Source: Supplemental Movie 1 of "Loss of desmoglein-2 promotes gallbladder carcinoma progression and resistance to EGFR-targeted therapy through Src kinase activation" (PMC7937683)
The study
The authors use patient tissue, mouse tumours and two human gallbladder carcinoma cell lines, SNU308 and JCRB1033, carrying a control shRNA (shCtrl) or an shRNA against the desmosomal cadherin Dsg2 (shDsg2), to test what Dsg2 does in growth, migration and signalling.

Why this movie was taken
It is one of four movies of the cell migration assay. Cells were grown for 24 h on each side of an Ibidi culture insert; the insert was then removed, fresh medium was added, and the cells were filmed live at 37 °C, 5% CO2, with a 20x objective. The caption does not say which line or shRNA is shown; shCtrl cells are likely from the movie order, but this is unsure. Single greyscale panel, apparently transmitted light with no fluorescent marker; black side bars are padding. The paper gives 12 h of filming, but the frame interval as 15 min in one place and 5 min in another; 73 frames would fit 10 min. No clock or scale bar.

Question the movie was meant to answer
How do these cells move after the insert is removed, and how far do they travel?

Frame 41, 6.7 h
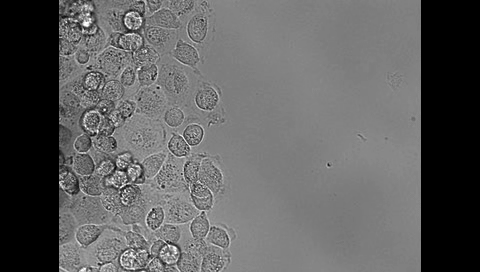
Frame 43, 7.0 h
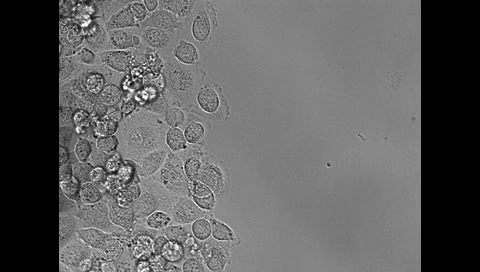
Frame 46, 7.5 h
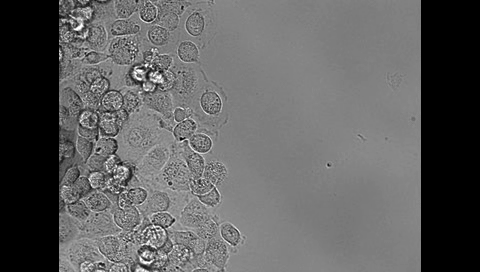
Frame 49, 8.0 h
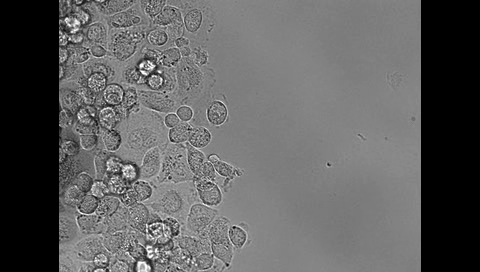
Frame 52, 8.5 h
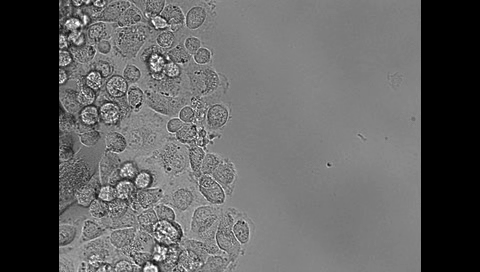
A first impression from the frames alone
Probable divisions cluster at the margin from about 7 h, after hours with almost none. Frames: for about 7 h no edge cell clearly becomes two bodies. From 7.2 h, at least five or six cells at or just behind the margin do so: the middle cluster cell, the failed recruit, the broad lower leader, the cluster's lower partner and the upper edge cell, then the lowest leader's neighbour at 11.5-12 h. Established: epithelial stretch can push G2 cells into mitosis, and growth factors in fresh medium can restart cycling, though quiescent cells usually need longer than 7 h to reach mitosis. Inference: removing the insert or changing the medium may release a pool of G2-held or late-cycle cells, most visibly at the edge. This could be a hidden confounder in a migration assay. The sample is small and deeper divisions are harder to see.

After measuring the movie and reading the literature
Edge cells divide mainly late in movie
In one movie of gallbladder cancer cells spreading into a gap, six cells (perhaps seven) at or near the front clearly split in two during the last five hours and none clearly did so in the first seven, but two early cases are unclear and the one comparable sister movie does not show such a switch.

What could not be tested comes first. There is no nuclear or cell-cycle marker, no replicate field, no unopened well and no medium-change control, so no cause can be assigned. The one comparable movie does not support the timing, and two early events here may be divisions.

What is seen: six cells at or near the front change from one rounded body to two smaller ones between 7.2 and 11.8 h, and a seventh probably does. The broad leader rounds for about 20-30 minutes, cleaves with violent blebbing, and its daughters respread; the upper edge cell does the same at 9.3 h. Size and persistence of the pairs argue against overlap or death.

All six firm divisions fall after 7 h. The silence before is less secure: two ambiguous events lie at about 0.3 h and 4.3 h, and the first hour has poorer contrast. Without them the timing is uneven beyond chance (scan p 0.006-0.016); with both it is not (0.12-0.19), and neighbouring divisions may not be independent. An automatic detector lacked specificity and decides nothing.

The late divisions are not a burst. For an assumed 35-45 front cells doubling every 24-40 h, about three to seven divisions in five hours are expected, and six or seven were seen. The same assumptions expect about four to ten in the first seven hours, against none to two seen. If anything needs explaining it is a quiet start, not a late release.

Movie 2 has one clear front division at about 10.3 h and three probable or possible ones from about 4.3 h. The other two movies cannot be scored. Deeper rows are hidden, so edge preference is untested.

Stretch release fits poorly: in MDCK sheets freed from a stencil, G2-held cells divide within 1-2 h and the rate is basal within 4 h. One cell here had been a small sphere for about three hours before dividing. A passing slow-down after handling remains possible; delay terms already appear in models of scratch assays.

In the passages and figures examined, the paper reports only front distance for these movies, and proliferation in separate assays. That division can confound gap closure is established.

Verdict: true divisions, weakly supported timing, untested trigger. Ordinary cycling in a small sample is the best account.

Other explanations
1. Transient slow-down after insert removal, fresh medium and transfer to the stage, of any length up to about 7 h (about 25%). For: 0-2 early against 6-7 late in this movie; delay terms are used in models of scratch assays (PMC12578354). Against: movie 2 has 2 probable or possible divisions before 7 h; loss of loose mitotic cells on washing could explain only about the first hour (inference). Untested: no handling control.
2. Release of G2-held cells by expansion or stretch (about 7%). For: the median front moved about 95 px in 12 h. Against: in MDCK the stencil-release burst comes at 1-2 h and is at basal level within 4 h; the late count is not above ordinary growth; cell A was a small sphere for about 3 h before dividing. Untested: cell-cycle phase, tension, Piezo1.
3. Growth-factor restart of quiescent cells by fresh medium (about 3%). For: medium was changed. Against: 7 h is short for G1 to mitosis (established knowledge). Untested: cycling state before removal.
Separate questions. Overlap or death in place of division: under 5% for the firm six, since single parents precede the pairs and several daughters respread; higher for D and for both early candidates. Edge preference: untested, because bright piled cells hide deeper divisions.

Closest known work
Nearest opened: PMC7617330. MDCK monolayers grown 24 h in stencils; removal triggers G2-held cells, with a mitotic burst within 1-2 h that is at basal level within 4 h, in dense actively cycling sheets only. Same: barrier removal and timing of division. Differs: normal epithelium, early burst, FUCCI and Wee1/Cdk1 evidence. Left as new: at most a possible late timing in one tumour-cell movie, not established.
PMC12578354 (opened): MDA-MB-231 scratch assays; says closure does not separate proliferation from migration, and that delay models have been introduced. Same: proliferation as a confounder. Differs: population densities, not individual edge divisions.
Not opened, abstract openings only: PMC9710850 (delay, migration and proliferation in a scratch assay); PMC4506581 and PMC4208362 (separating motility from proliferation); PMC7498264 and PMC6131553 (proliferation and migration patterns in sheets); PMC10530101 (stretch and mitosis through Piezo1).

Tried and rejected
Automatic detection of division by texture and frame-to-frame change: not specific, bright piled and blebbing cells dominate. Drift, repeated frames and focus checked; only early contrast matters. Edge-versus-interior comparison abandoned: deeper cells are hidden. Movies 3 and 4 could not serve as controls. A G2-release burst is disfavoured mainly on timing. Could not be run: blinded second scoring, a nuclear or cell-cycle marker, replicate fields, confluent-well or medium-change controls. Front cells were not counted by segmentation, so expected division numbers rest on assumed values.

